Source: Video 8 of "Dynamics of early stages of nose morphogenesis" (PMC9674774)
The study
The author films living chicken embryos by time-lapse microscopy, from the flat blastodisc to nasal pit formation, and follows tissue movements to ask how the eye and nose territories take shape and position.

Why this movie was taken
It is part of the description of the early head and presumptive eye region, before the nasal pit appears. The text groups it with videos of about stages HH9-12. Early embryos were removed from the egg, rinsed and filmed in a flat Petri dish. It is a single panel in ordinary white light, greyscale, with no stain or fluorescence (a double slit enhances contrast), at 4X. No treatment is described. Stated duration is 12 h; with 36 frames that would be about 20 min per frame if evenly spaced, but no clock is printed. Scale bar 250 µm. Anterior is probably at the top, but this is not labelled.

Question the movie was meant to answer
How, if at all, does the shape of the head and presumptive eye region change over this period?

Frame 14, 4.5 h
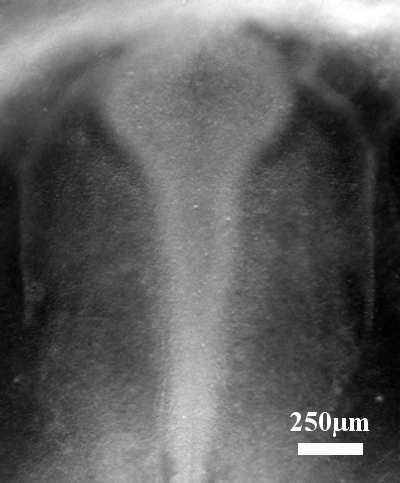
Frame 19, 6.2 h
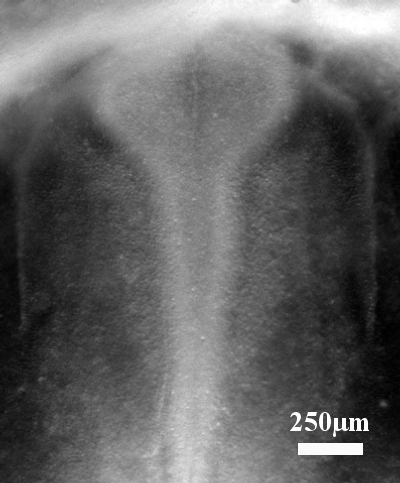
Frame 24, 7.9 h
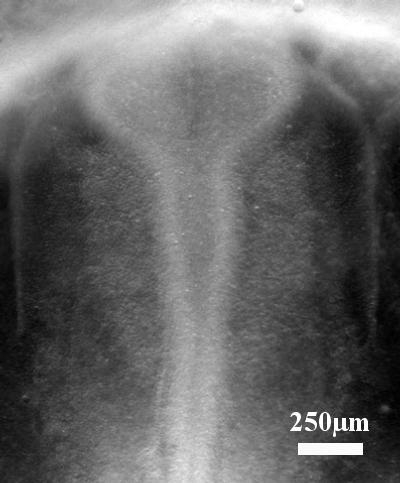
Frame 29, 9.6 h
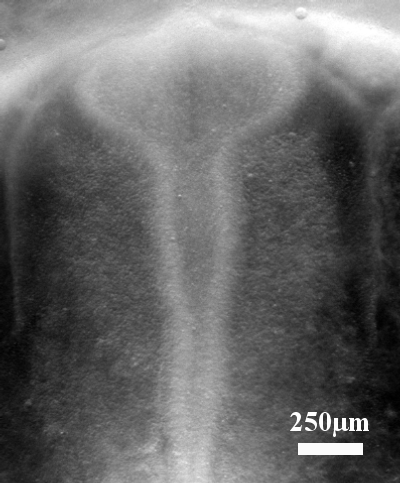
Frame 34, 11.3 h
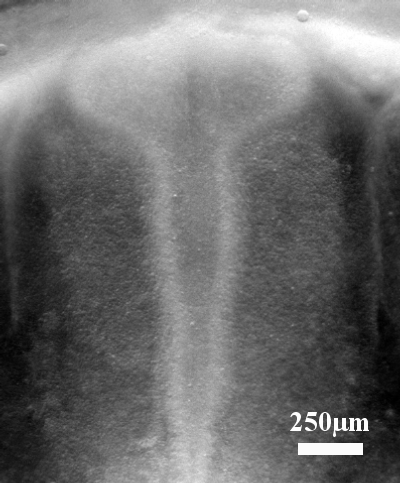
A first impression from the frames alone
A coherent granular sheet crosses nearly still flank tissue in unlabelled white light, probably cranial crest. Seen: a coarse-grained sheet separates from both neural walls from about 3 h and spreads roughly 400 µm per side with a continuous, nearly mirror-image front, while flank grain and the lateral fold lines move much less. Known: chick midbrain crest starts migrating at about this stage and travels under the ectoderm. Inference: this is cranial crest emigration readable without a label. The background concerns head and eye shape and does not mention it. Such a movie could give front speed and left-right synchrony together with optic evagination in one embryo. Head mesenchyme or a texture change in the ectoderm remain possible.

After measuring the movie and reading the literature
Migrating head crest cells, visible without dye
In a plain white-light film of one chick embryo head, a grainy layer spreads sideways from both sides of the brain across slower tissue; it is very probably the well-known migration of cranial neural crest cells, which the author's own caption already mentions for another film of the same embryo.

What cannot be settled comes first: no crest label exists for this embryo, so cell identity is inferred, and no second embryo among the films opened shows the event clearly.

In this one embryo, after the anterior neural tube closes, a grainy layer leaves both sides of the midbrain-hindbrain and spreads across the flank, as the first reader described. Kymographs show two diverging edges from about 3-4.5 h, while the lateral folds hardly move. Ten of 16 side-by-level tracks are clean, at 37-52 µm/h; at the three levels clean on both sides the left is slightly faster, so the mirror symmetry is approximate. In 8 of 8 tests the brightness step at the edge exceeds that at the same place eight frames earlier.

The reader's main refuter was the whole flank stretching at the speed of the edge. Raw grain ahead moves only 3-8 µm/h, which excludes that. Behind the edge, raw grain moves 14-20 µm/h, and 31-34 µm/h once a static layer is subtracted. Some results temper this: the subtracted estimate is 17-25 µm/h even just ahead, and grain is slower than the edge by every estimate. So a faster layer behind the front is shown; its true speed is not. Stage, site and direction fit cranial crest. Head mesenchyme or an ectodermal texture wave is less likely but not excluded.

The author already knew it. The legend of Video 8, this film, mentions only the eye stalk, but that of Video 6 says neural crest cells start to migrate by its end. MOESM7, Video 6 by file order, is the same embryo mirror-reversed: fine texture matches better flipped in 5 of 5 frames (0.60-0.68 against 0.34-0.46) and in the right order. By eye, Fig. 4b, from Video 6, matches unmirrored MOESM7 frames, and its last panel shows the sheet's sharp edge, unlabelled. The event is thus named and pictured for this very embryo, though I found no measurement of it in the parts read.

MOESM7 is therefore not a repeat: 0 of 5 opened films gives an independent clear front. Two earlier-stage films lack it, as expected; MOESM3 is ambiguous. The two files' scale bars disagree by about 1.3 times, so speeds are uncertain by at least that.

The nearest outside papers put chick cranial crest beneath the ectoderm (PMC5728719) and show HNK-1-positive midbrain crest at 8 somites (PMC3439457). What is left is a modest unlabelled measurement from one embryo, not a new phenomenon.

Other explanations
1. Head mesoderm or mesenchyme rearranging, about 5%. For: same depth; not excluded without a label. Against: the front starts at the neural wall on both sides, and tissue already in the flank moves slowly. 2. Ectodermal texture or thickening wave, about 3%. For: grain moves slower than the edge. Against: grain behind the front is carried outward faster than grain ahead on both sides, raw and static-removed, though the static-removed margin is modest. 3. Whole flank stretching, about 1%. Against: raw grain ahead 3-8 µm/h and folds 0-10 µm/h, front about 45. 4. Lighting, focus or shadow edge, about 1%. Against: two opposite-moving edges with grain behind; MOESM7 gives weak support because it may be the same raw recording.

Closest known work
Nearest: PMC9674774 (opened), same embryo, crest migration named in the Video 6 legend and pictured unlabelled in Fig. 4b; left over is only the measurement of the front. Nearest outside it: PMC5728719 (opened, passages): chick cranial crest travels just underneath the surface ectoderm; labelled streams and gene expression, no unlabelled front. PMC3439457 (opened, passages): midbrain crest, HNK-1 positive at 8 somites in fixed chick embryos; no live front. PMC5159958 (opened, passages): in vivo imaging of quail cranial crest; trailing cells faster and less directional than leaders. PMC2405773 (opened, passages): avian cranial crest Eph/ephrin; no unlabelled front in the passages returned. PMC8126411 (abstract only): crest-derived facial mesenchyme symmetry by live imaging in chick.

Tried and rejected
Plain particle image velocimetry mixes the still and moving layers, so I subtracted the static layer and tested this on a synthetic mixture; a static-only control was not run, and the real still tissue shows a floor of about 17 µm/h. Texture energy as a front marker is noisy. 6 of 16 front tracks were not used. MOESM7 as an independent repeat was rejected once the mirrored match was found. The first mirror test returned no output and was rerun smaller. MOESM7 front slopes (right -0.15 to 1.16, left -1.58 to -2.96 px/frame) were erratic because the tracker jumped, and do not confirm the speed or the symmetry.

